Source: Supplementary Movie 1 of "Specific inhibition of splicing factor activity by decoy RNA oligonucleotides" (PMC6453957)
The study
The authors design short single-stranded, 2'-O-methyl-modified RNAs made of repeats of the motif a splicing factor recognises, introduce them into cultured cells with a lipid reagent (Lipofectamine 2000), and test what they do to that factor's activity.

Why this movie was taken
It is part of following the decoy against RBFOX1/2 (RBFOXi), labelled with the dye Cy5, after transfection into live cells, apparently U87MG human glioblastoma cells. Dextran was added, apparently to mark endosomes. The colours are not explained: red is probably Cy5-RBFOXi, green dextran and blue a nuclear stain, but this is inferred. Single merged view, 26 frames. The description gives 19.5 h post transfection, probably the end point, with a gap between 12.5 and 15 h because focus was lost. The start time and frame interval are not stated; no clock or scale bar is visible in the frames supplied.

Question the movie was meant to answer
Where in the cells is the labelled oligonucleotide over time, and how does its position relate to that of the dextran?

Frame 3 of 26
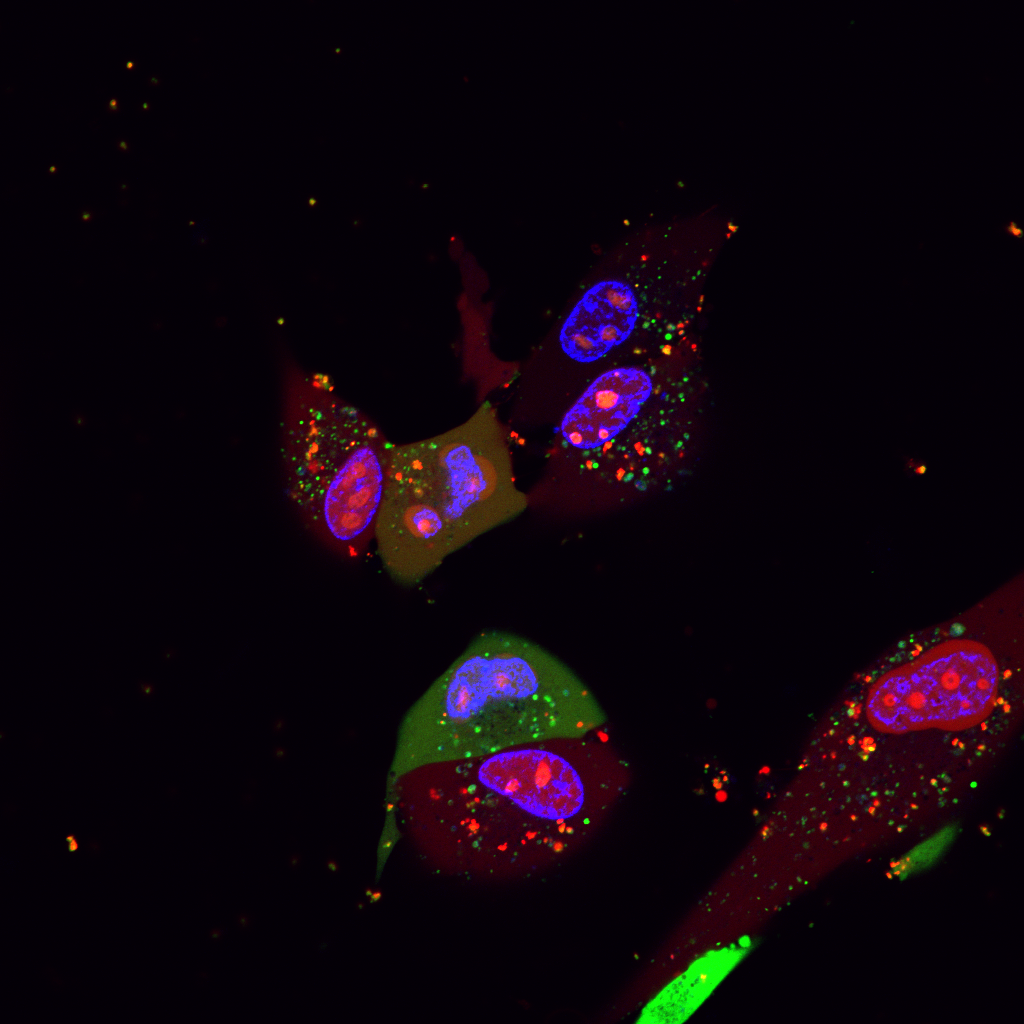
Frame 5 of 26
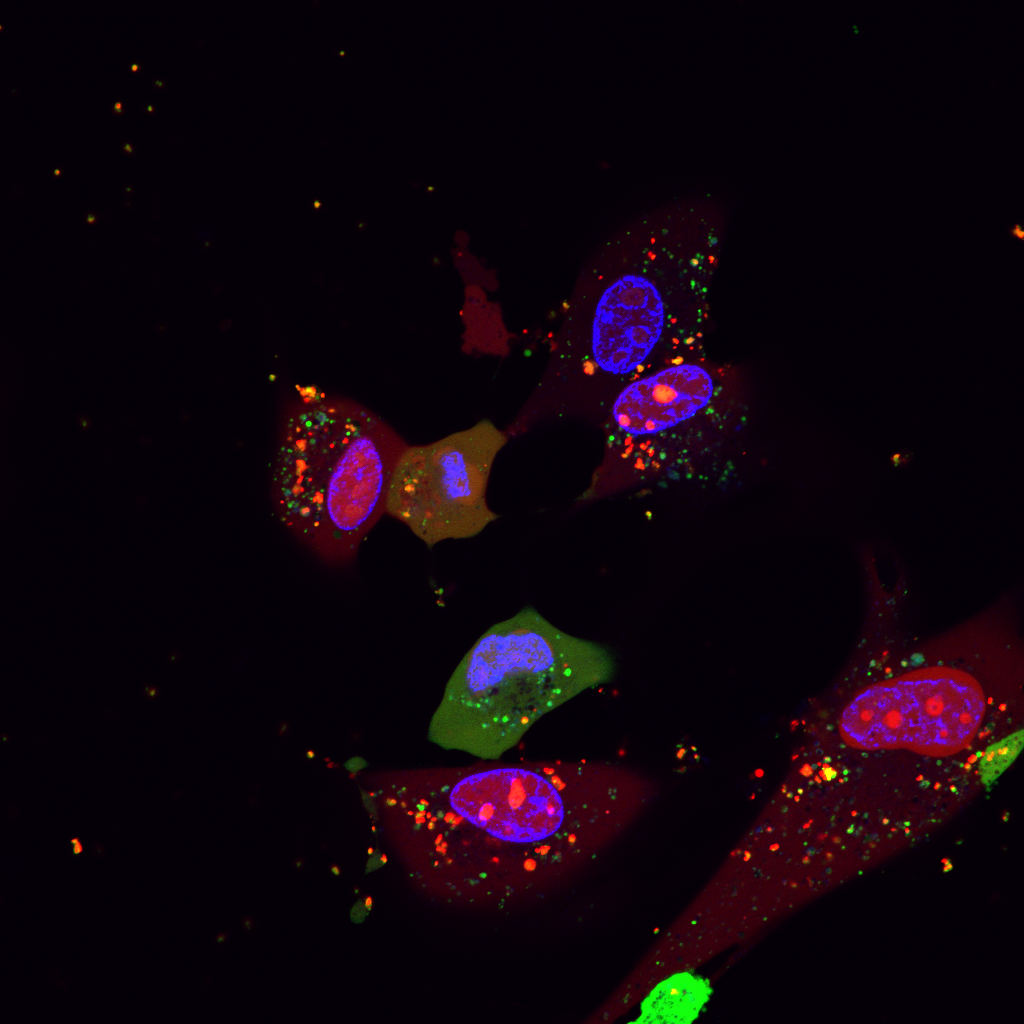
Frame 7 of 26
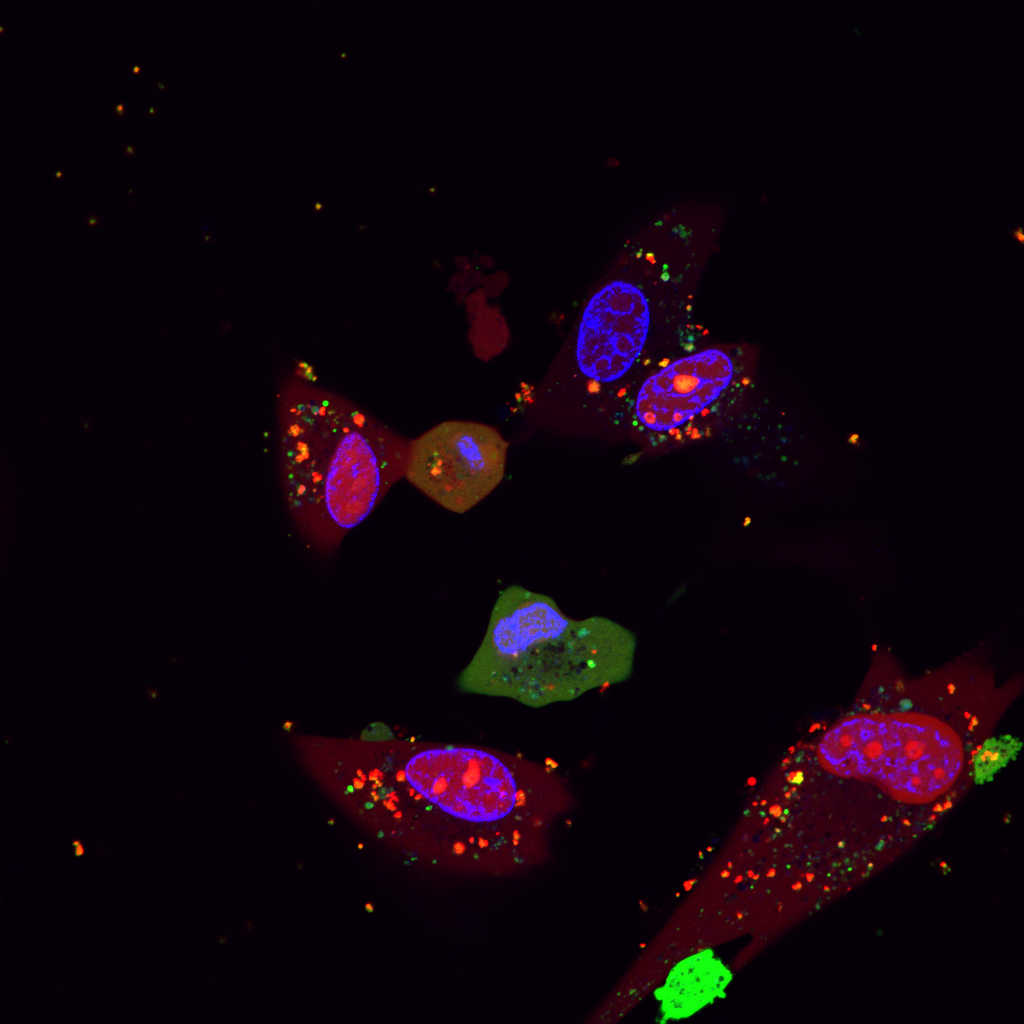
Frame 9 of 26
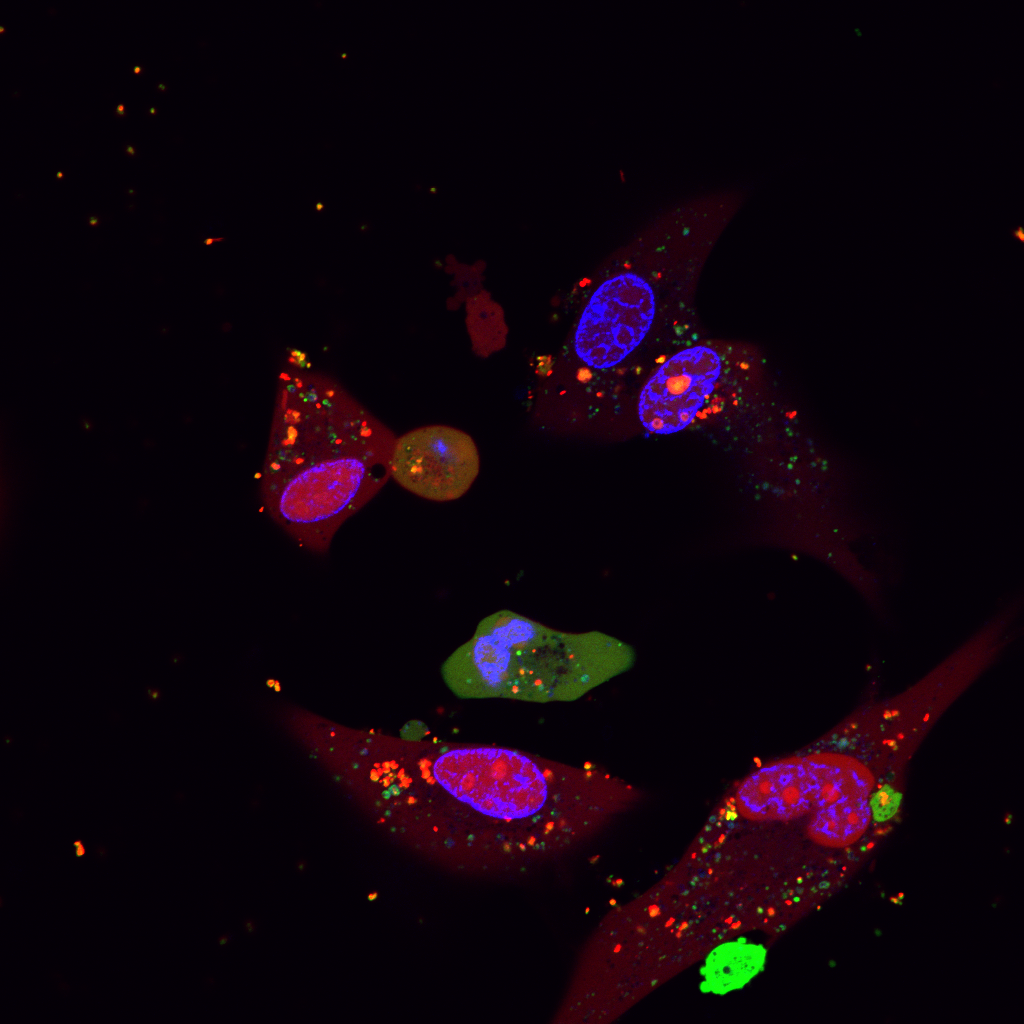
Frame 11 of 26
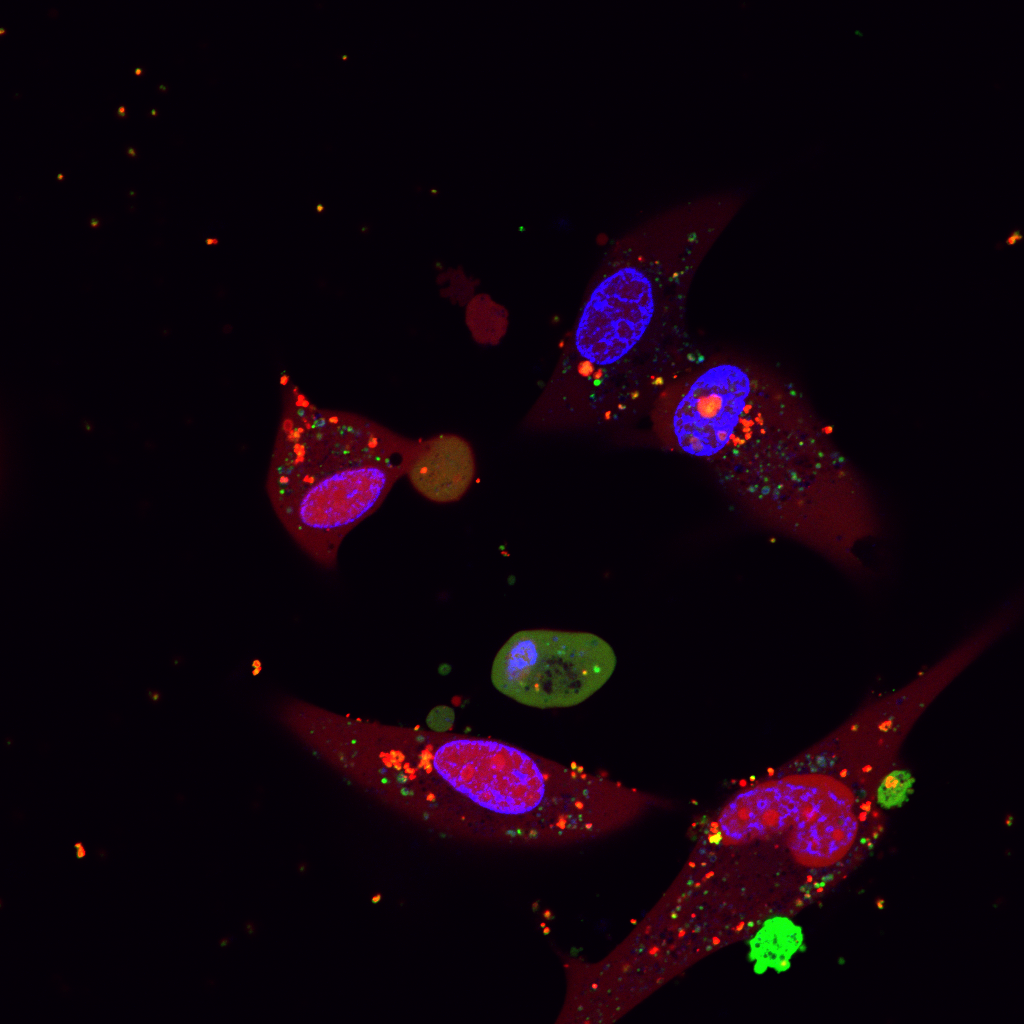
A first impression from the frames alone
Nuclear Cy5 takes opposite courses: nucleolus to nucleoplasm in two cells, nucleoplasm loss with nucleolar retention in a third. Seen: the compact, probably nucleolar Cy5 bodies blend into a Cy5-rich nucleoplasm in the leftmost nucleus (frames 3-5) and later in the migrating nucleus (frames 8-11). The lower paired nucleus does the reverse: its nucleoplasm loses Cy5 over about frames 8-12 as its nuclear stain becomes brighter and more uniform, while its central body stays bright. Known: the nuclear location of modified oligonucleotides depends on protein binding, chemistry and dose. Inference: nucleolar storage may be a reversible state, with nucleoplasmic binding sites (possibly RBFOX complexes) competing for the same pool. The unsynchronised timing argues against one shared optical cause, but each nucleus could have shifted in the section.

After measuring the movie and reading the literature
Labelled decoy RNA dims in most tracked nucleoli
In four of five tracked nuclei a fluorescent decoy RNA that was concentrated in nucleolus-like bodies dimmed there relative to the rest of the nucleus, disappearing as separate bodies in three, while in the fifth the DNA stain brightened, the rest of the nucleus lost decoy and the bodies stayed visible.

Cause is untested: there is no nucleolar marker, z-stack, scrambled decoy, free dye or death reporter. What is seen is two different courses.

In four of five tracked nuclei, decoy concentrated in nucleolus-like bodies dims relative to the nucleoplasm: to undetectable in the leftmost nucleus by frame 5, the upper paired by frame 8 and the migrating by frame 16, and partly in the elongated one before tracking was lost. The upper paired nucleus, which the first reader did not list, is the best test. Its three Hoechst-ringed holes stay in the section after Cy5 has left them, so the section did not simply move. In the migrating nucleus the section total stays near 915-943 while nucleoplasm rises, which fits transfer. The balance is weaker elsewhere: the total falls 4% in the upper paired nucleus and 8% in the leftmost, whose holes are indistinct, and bright bodies are clipped.

In both other movies fewer nuclei show bright bodies with time, but these are pooled nuclei, some keep bodies late (3/8 in Movie 2), and one drop may coincide with a focus gap. Since the cells start rounded, recovery from handling or light stress could drive the dimming.

The fifth, lower paired nucleus differs. Over frames 8-11 its nucleoplasm falls from 102 to 77 as Hoechst rises from 121 to 175, and the nucleus later shrinks. Nucleus over cytoplasm falls from 3.65 to about 1.1. Its bodies remain visible, but their mean signal did not rise; the higher ratio comes from the falling nucleoplasm. I read this as lost nuclear retention in an injured, perhaps dying cell. Against it: dextran does not flood in, the cell stays attached, more cytoplasm enters the section after frame 8, and Hoechst brightness does not predict low nuclear Cy5 consistently across movies. No other full switch was seen in two further movies, only one similar end state. Nor do retained bodies mark failing nuclei: in Movie 2 many late nuclei with a normal ratio kept them.

The first reader's reversible pool with RBFOX competition is not supported; none of three emptied nuclei was seen to refill.

The paper prints this field at 11 h in Supplementary Fig. 3B and shows related images in Supplementary Figs 1A, 2 and 3A, but the passages found discuss only nucleus, cytoplasm and endosomes. The nearest paper opened, PMC9019733, reports stable inclusions and nucleolar disturbance with phosphorothioate oligos. What is left as new is a descriptive time course of Cy5 leaving nucleolus-like bodies, in few cells and without controls.

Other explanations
Section or focus shift: about 0.15 for dimming overall; lowest for the upper paired nucleus (holes remain), not excluded in the leftmost. About 0.15 for the lower paired nucleus: body and upper neighbour remain in focus, but cell height clearly changes.
Photobleaching: about 0.05; nucleoplasm does not fall with the bodies, though totals fell 4-8% in two nuclei.
Display rescaling: about 0.03; upper paired nucleoplasm steady at 62-65, f8-16.
Chromatin exclusion as Hoechst fills the lower paired section: contributes (red-blue correlation -0.36 to -0.78, f8-18); as sole cause about 0.15, since the interchromatin value also falls.
First reader's reversible pool with RBFOX competition: about 0.1; 0 of 3 emptied nuclei were seen to refill, and no RBFOX marker or scrambled decoy was imaged.
Dye cleaved from oligo: about 0.15, untested.
Handling or light stress, or recovery from it, as driver of dimming: about 0.3, untested; all three movies fade early.

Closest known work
Nearest opened: PMC9019733 (passages). Same: transfected 2'-O-methyl oligos and subnuclear disturbance, nucleoli included. Differs: phosphorothioate backbone, stable inclusions; phosphodiester oligos gave none; no dimming of nucleoli over hours in the passages read. Left as new: only the time course of Cy5 leaving nucleolus-like bodies.
PMC5344492 (passages): modified single-stranded RNAs reach nuclei of bright live HeLa cells, integrity followed to 24 h; no nucleolar course in the passages read.
PMC9773396 (passages): envelope permeability rises with apoptotic events in parvovirus infection; same kind of end state as the lower paired nucleus, other cargo and trigger; leaves little new there.
PMC3595268 (not opened, abstract): nucleophosmin moves from nucleolus to nucleoplasm after UV.

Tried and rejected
First nucleolus script printed nothing; rewritten. Hoechst brightness as a general predictor of low nucleus/cytoplasm: inconsistent over movies and repeated measures of few nuclei, rejected. Retained bodies as a mark of failing nuclei: bodies were present in 15/15 late bright nucleus-frames in the main movie and 6/6 in Movie 2, but also in 91% of 11 moderate-Hoechst ones in Movie 2 with normal ratio, rejected. Green in bright nuclei is probably red bleed-through (inference). Frame interval could not be fixed. Body detection is relative to nucleoplasm, so it can exaggerate retention when nucleoplasm falls.

